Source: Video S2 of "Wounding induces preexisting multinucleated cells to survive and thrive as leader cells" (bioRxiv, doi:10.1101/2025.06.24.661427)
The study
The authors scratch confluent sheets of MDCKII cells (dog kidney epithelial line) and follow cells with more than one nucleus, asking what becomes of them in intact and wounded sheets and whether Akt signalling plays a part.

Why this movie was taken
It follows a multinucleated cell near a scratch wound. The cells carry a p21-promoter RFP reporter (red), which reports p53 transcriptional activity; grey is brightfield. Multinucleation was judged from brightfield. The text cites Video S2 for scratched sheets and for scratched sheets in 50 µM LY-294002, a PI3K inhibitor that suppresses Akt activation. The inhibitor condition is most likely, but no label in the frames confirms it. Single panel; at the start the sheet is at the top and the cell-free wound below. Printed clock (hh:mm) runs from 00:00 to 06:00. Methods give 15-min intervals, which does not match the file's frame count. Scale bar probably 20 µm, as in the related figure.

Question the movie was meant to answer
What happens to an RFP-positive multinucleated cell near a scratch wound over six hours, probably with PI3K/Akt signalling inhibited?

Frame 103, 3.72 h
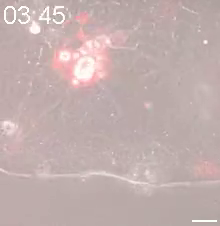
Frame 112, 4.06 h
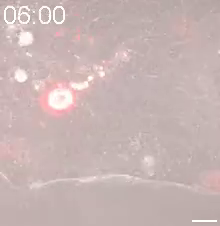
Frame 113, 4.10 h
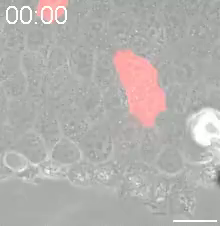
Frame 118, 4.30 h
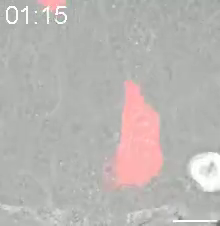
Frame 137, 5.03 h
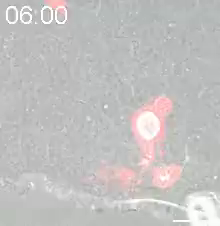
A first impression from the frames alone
The three inhibited cells collapse within a narrow clock window, despite different positions and prior behaviour. Frames: blebbing or abrupt withdrawal starts at about 02:30-03:00, 02:30-02:45 and 02:15 on the printed clock. One cell was several rows back and barely advancing, one was migrating toward the wound, and one was stretching in the sheet. Inference: a timer started by drug or scratch, such as decay of a short-lived survival protein after PI3K/mTOR loss, explains this better than local competition, which should give scattered times. Intact-sheet deaths described in the summary were hours apart. Three selected cells are few, and the delay between drug addition and 00:00 is unknown.

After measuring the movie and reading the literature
Three inhibitor-treated cells die at similar times
Under a PI3K blocker, three of three followed p53-active cells near a wound start to die about two to three and a quarter hours into the recording, but three examples and an unknown drug-addition time cannot show that a drug-started timer sets the moment of death.

The test that would decide the timer, shifting the time of drug addition, cannot be run on these movies, and the paper does not report when the drug was added relative to 00:00. What follows concerns three cells.

The followed cells carry a red reporter of p53 activity. In wounded sheets without inhibitor, three of three keep spreading or moving for six hours. After the LY-294002 card, three of three die: they speckle, bleb, break up and leave a bright round body. The contrast is the paper's own result (Fig. 2F-G). Its plotted controls are less clean than the movie: some samples lose cells without drug.

The first reader noticed that the three deaths come close together. By eye, first signs appear at 02:45, 02:00-02:30 and 02:00-02:15. How narrow this is depends on what is called onset. Shrinkage of the red area by a fifth gives a spread of half an hour; the other five rules give 1 to 1.75 hours. Three random times over six hours would be this close in 2% to 21% of cases, and only the tightest rule, which also misfires in one control, passes 5%.

A timer does not follow. A drug that raises the risk of death after a short lag will put most deaths in the same hours without a clock. Nor does synchrony exclude neighbours: if the inhibitor weakens every loser cell at once, competition could act at once too. In the third recording a pale red body at the wound edge turns granular where the dying cell's tip points, and the two collapse together; it could be a neighbour or part of the same cell. Other cells round up in two of three inhibitor recordings, but round bodies also occur in controls. One dim reporter cell survives to 06:00, though it may be less p53-active or not multinucleated.

The intact-sheet comparison is weak: two deaths, at about 03:45-04:00 and 14:45, over 18 h, one of them not far from the inhibitor deaths.

The paper shows Akt phosphorylation reduced in a 3 h blot and leaves open cell-autonomous death versus elimination by neighbours. Fast apoptosis when PI3K loss combines with MCL-1 loss is known in prostate cancer cells (PMC3764099); MCL-1 was not examined here.

Verdict: three deaths roughly clustered, seen; cause, mechanism and timer, untested. Death times for all scored cells, with staggered drug addition, would settle it.

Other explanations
1) Small-sample coincidence or choice of illustrative clips (25%): for, n=3 and p=0.02-0.21 by criterion; against, no known selection by time.
2) Strict drug-started timer such as decay of MCL-1 (about 10%): for, similar times despite different behaviour, and p=0.02 under the tightest rule; against, the wider spread under the other rules, possible reporter-positive survivors, unreported drug-addition time. Not tested.
3) Scratch-started clock: 0/3 scratch controls die by 06:00, so scratch alone does not kill these; it could still set time zero, since drug and scratch times are not separated in the Methods. Not tested.
4) Local competition or contact: not excluded by synchrony, because PI3K loss could weaken all losers at once. In LY3 a pale red edge body turns granular at 01:45-02:15 where the followed cell's tip points, and both round up together. It may be a neighbour or a basal protrusion of the same cell; it is not an independent timing sample.
5) General drug toxicity: non-followed bodies round up in LY1 (about 03:15) and LY3 (about 02:30-03:00), so death is not restricted to followed reporters. But round bright bodies also occur in controls 1 and 3, and LY2's was there at 00:00, so this does not separate drug from background death.

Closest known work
PMC3764099 (opened by passages) is the nearest: PI3K inhibition combined with cycloheximide, or MCL-1 loss together with BAD dephosphorylation, gives rapid apoptosis (within 6 h for the drug pair) in prostate cancer cells, scored by time-lapse. Same: PI3K loss, hours-scale blebbing death, MCL-1 idea. Differs: cancer line, population percentages, no wound, no multinucleated cells.
PMC4848481 (opened by search terms, one passage returned; abstract): raised p53 makes MDCK cells hypersensitive to crowding and leads to elimination. Differs: no PI3K-inhibitor timing.
PMC5785974 (listing only): cell-to-cell variation in time to death after TRAIL.
PMC2873422 (listing only): LY294002 induces apoptosis in carcinoma cells.
Left as new: only the remark that 3 of 3 example cells begin to die at roughly 2 to 3.25 h. In the listings of 9 searches I saw no paper on death timing of multinucleated epithelial cells after PI3K inhibition.

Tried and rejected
Area and texture thresholds for an objective onset: deaths are clear, but the spread runs from 0.5 to 1.75 h with the rule. The red-area rule is not used alone: red is saturated and control 1 triggers it on leaving the frame. LY2 texture rises at 02:00, dips below 5 at 02:15, then rises again, so its onset is soft. Bystander counting by bright objects mixes debris, wound-edge glare and dead cells, and is positive in controls too; used only with visual checks. Intact-sheet deaths as proof of scatter: the first, 03:45-04:00, is only about 0.5-2 h later than the LY cells; the second is 14:45. Two cells over 18 h are not a fair comparison with 6 h clips.

